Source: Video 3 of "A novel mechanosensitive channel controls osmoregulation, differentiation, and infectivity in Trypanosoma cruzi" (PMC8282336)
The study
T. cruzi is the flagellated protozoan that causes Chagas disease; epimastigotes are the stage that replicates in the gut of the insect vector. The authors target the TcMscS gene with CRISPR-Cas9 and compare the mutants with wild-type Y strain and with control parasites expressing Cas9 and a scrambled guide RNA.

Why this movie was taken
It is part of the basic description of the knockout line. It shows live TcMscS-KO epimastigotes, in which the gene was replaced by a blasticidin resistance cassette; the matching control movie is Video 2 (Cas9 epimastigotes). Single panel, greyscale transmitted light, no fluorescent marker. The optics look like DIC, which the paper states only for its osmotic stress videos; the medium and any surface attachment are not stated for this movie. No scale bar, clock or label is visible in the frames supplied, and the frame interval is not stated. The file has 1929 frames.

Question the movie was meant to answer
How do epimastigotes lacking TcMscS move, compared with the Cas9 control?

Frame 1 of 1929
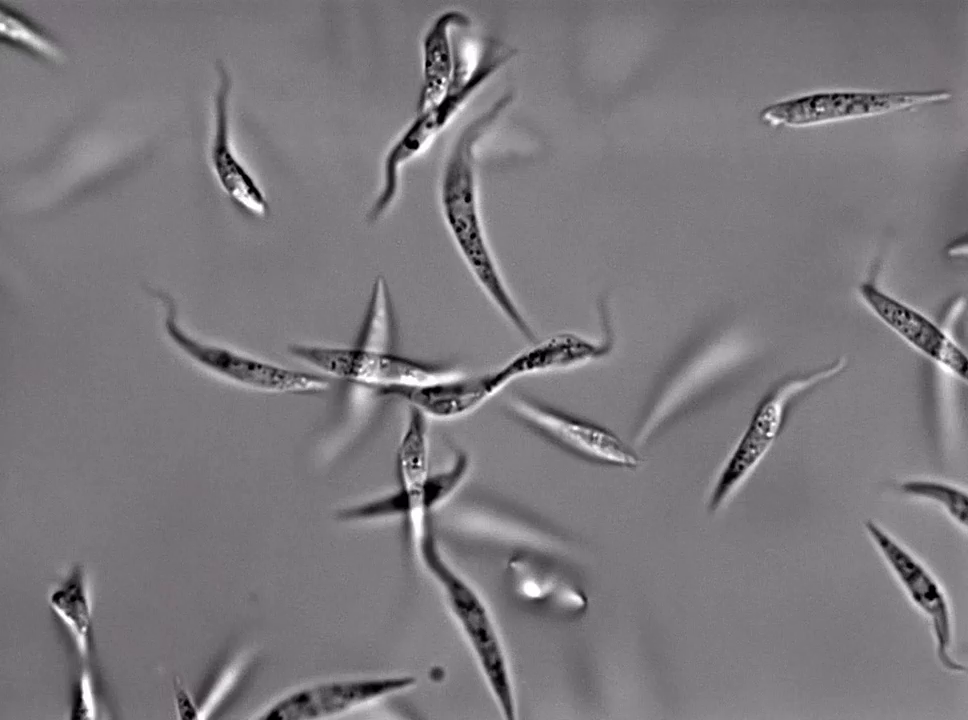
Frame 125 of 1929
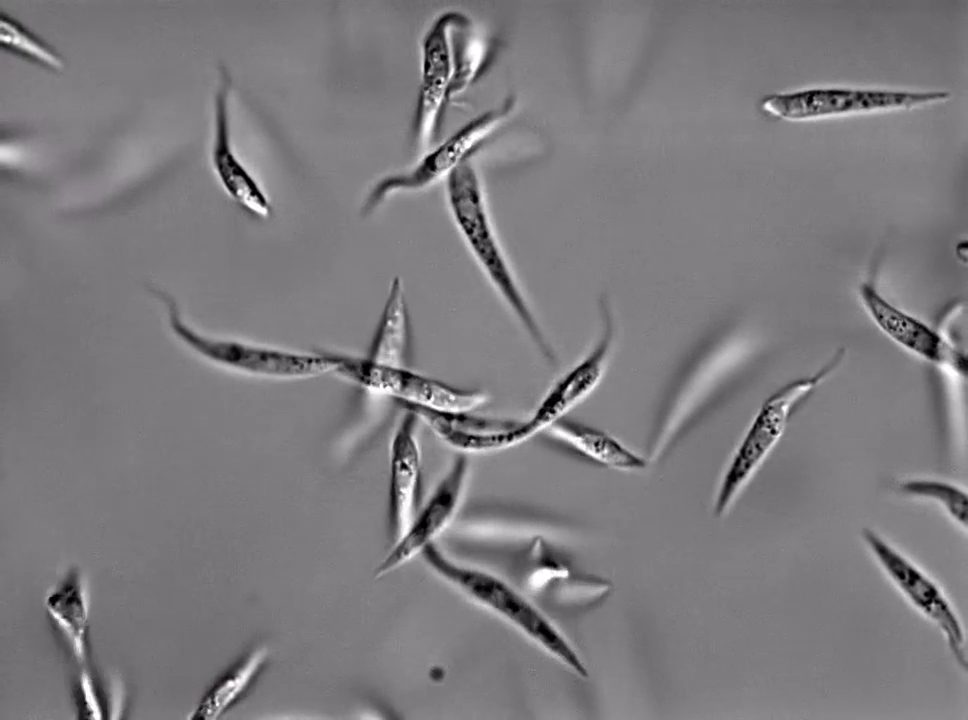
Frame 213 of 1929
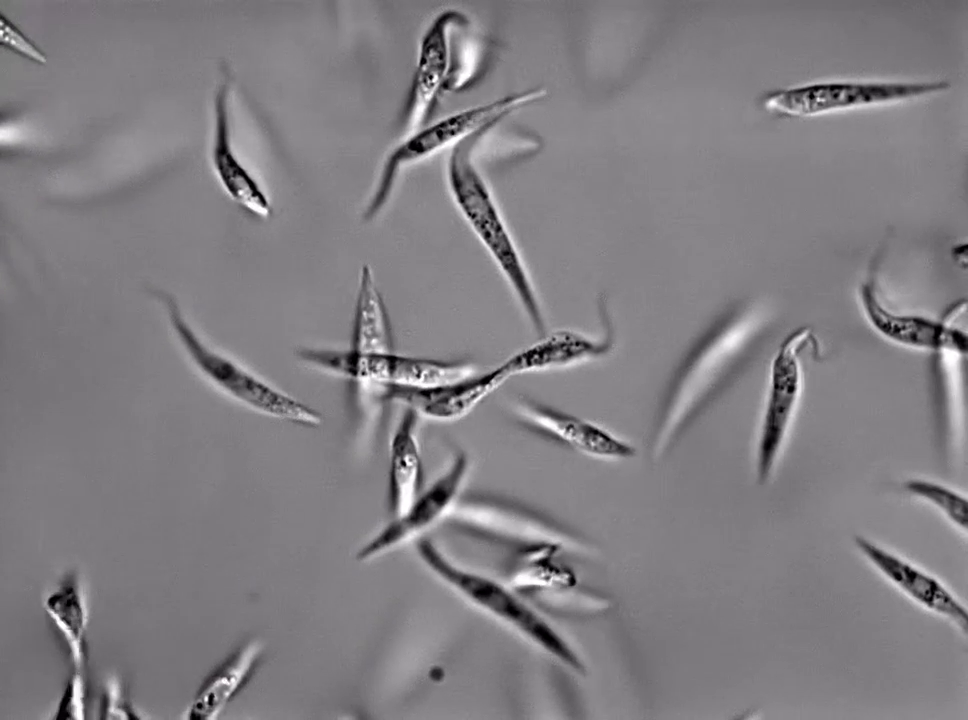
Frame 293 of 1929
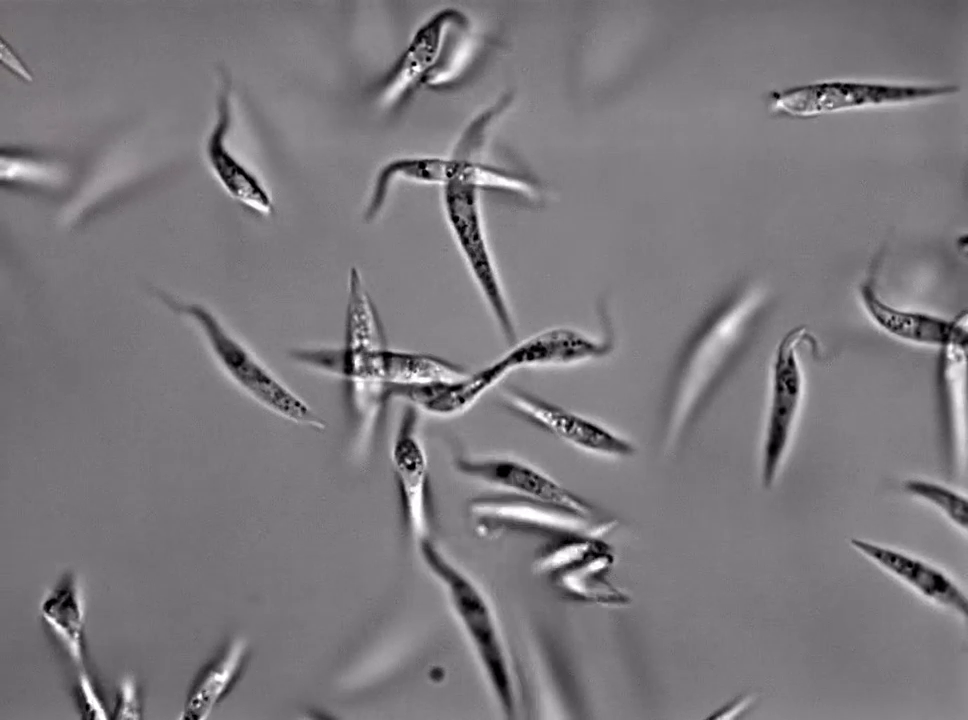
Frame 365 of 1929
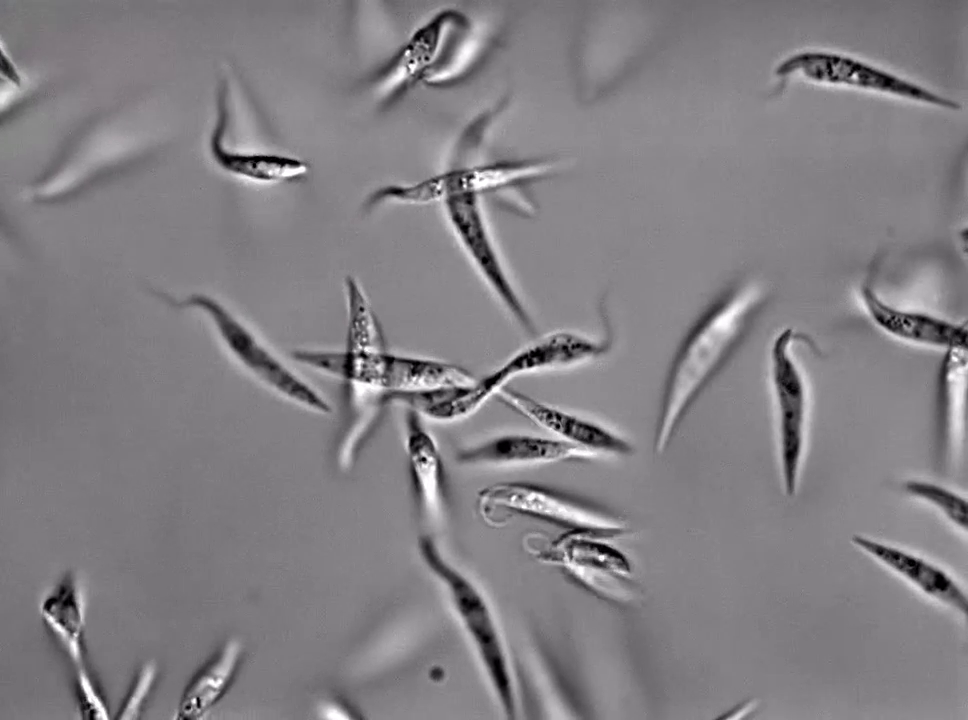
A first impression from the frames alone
A clear flagellum keeps almost the same curve across many irregularly spaced samples, so it may not be beating. Seen: the waisted cell's flagellum leaves the lobe and hooks upward in nearly the same shape in frames 1, 213, 293, 445, 641, 745, 825, 909, 1165, 1267, 1513, 1597 and 1763, and it is sharp rather than smeared. It changes mainly when the lobe itself flexes. Known: a flagellum with a propagating wave should be caught at varied phases when sampled irregularly. Inference: this flagellum is probably stalled or held at its tip. The slow swings of other cells may then come from quasi-static bends, elastic relaxation or outside forces. This weakens the notes' reading of 'intermittent axonemal beating' and would be a more specific phenotype than slow swimming if control flagella do beat.

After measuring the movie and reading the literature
Stuck flagellum tips look frozen, knockout or not
One mutant parasite's flagellum does keep the same hooked shape for most of the movie, but its outer part behaves as if held in place while its base moves in bursts, and some control parasites also have steady outer flagella.

Epimastigotes of Trypanosoma cruzi often stick to surfaces by the flagellum. The question is whether a flagellum that looks unchanged across the knockout movie is stalled or held.

What cannot be tested comes first. The frame interval is unknown, the contact with the surface is not visible, and there is no high-speed or rescued-line movie. Cause is therefore inferred.

The observation stands. No decoded frame is a repeat. The hook keeps its shape in 80% of samples and in 13 of 13 of the reader's frames, allowing for small shifts. My first estimate of 30% was an error of method.

The outer flagellum behaves as if held. In the 42 samples before frame 1790 when the hook changes shape, the outer part keeps its lateral position (sd 0.37 px) while the base is displaced by about 4 px. The hold is not absolute: after 1790 the outer part sits 4.3 px aside. The base is quiet early, moving in 20 of 324 samples, then moves in 38 of 74 between frames 1301 and 1597 and in 29 of 34 at the end. The final burst coincides with a neighbour touching the flagellum, and a tail crosses the waist earlier, so active bending is likely but not shown. Long pauses of the axoneme are not excluded.

The control speaks against a knockout-specific freeze, with limits. By one rule, 4 of 4 knockout and 4 of 7 control probes have a steady stretch; three control flagella never do. In control cell c3 a fresh wave appears in almost every sample behind a steadier end, and movement falls from 4.57 to 0.45 px towards the end. The measurement can thus detect beating, and a steady end need not mean a dead axoneme.

So "held at its tip" is supported for this cell, "stalled" is unproven as a lasting state, and the finding does not overturn intermittent beating. Attachment of the distal flagellum while epimastigotes beat and pivot is already published in cells without this mutation, with reduced movement under multiple tethering (PMC10032539).

The source paper reports reduced motility from these two videos and, in response images, lower speed and short flagella. The figures and passages opened contain no beat or attachment analysis. Whether knockout flagella pause longer when held is an open lead: c3 changed in 88% of proximal pairs, but control c1 in 18%, the same as the waisted cell.

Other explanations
1. Axoneme paused for long periods, with or without attachment: about 0.4 as a contributing cause, because the base is quiet in 304/324 early samples. Permanently paralysed axoneme with all movement passive: about 0.15; against it are 38/74 moves at 1301-1597, but contact at the waist cannot be ruled out as the driver.
2. Late bursts are passive pushes by neighbours: about 0.3. For: contact at 1797-1857. Against: flips at 1481 and 1497 with nothing touching the flagellum itself.
3. Aliasing of a regular beat: under 0.03. The shape holds in 80% of samples and the changes are grouped, not periodic.
4. Repeated frames: excluded.
5. A knockout-specific freeze: not supported by steadiness alone, since 4 of 7 control probes also pass; not excluded either, since 4 of 4 KO probes pass and the numbers are too small to compare.

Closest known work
PMC10032539 (opened by passages) is nearest: T. cruzi epimastigotes stick by the anterior flagellum, the distal end remains attached during flagellar movement, the body pivots, and multiple tethering reduces flagellar movement. Same: steady outer end with a moving body. Different: flow chamber, no TcMscS mutant; no tether or pad is resolved here. What is left as new: only that such a flagellum is seen in a TcMscS-KO cell.
PMC8282336 (source, opened): slower KO motility; no beat analysis.
PMC10128032 and PMC8777028 (abstracts only): beating of the amastigote flagellum; trypanin-null motility.
PMC13340794 (opened): flagellar-tip cAMP and adhesion, no beat data in passages read. PMC11520290 and PMC2894934, opened by passages: no direct match.

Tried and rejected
Fixed-position shape correlation gave 30% and a false excursion at 1565-1745; replaced by the shift-tolerant match. Darkest-pixel tracking jumped to the body. The earlier comparison "sd 0.58 px, same as a speck" is dropped as a headline: it covered samples 0-429 only, the speck's IQR was smaller (0.25 vs 0.73 px), and the outer part shifts later. Probes c5, c9, c10, c11 did not follow one flagellum. Hand-chosen windows in a check were replaced by the uniform rule of a check. Video 2's speck is noisy (sd 0.94 px), and a plain background box in Video 3 fell below 0.8 in 13% of pairs, so small differences in changed-pair rates carry little weight. Whole-movie motion (4.9 vs 14.5 grey levels) is confounded by crowding and out-of-focus cells. Looped KO flagella hold their curl for runs of samples but were not scored.

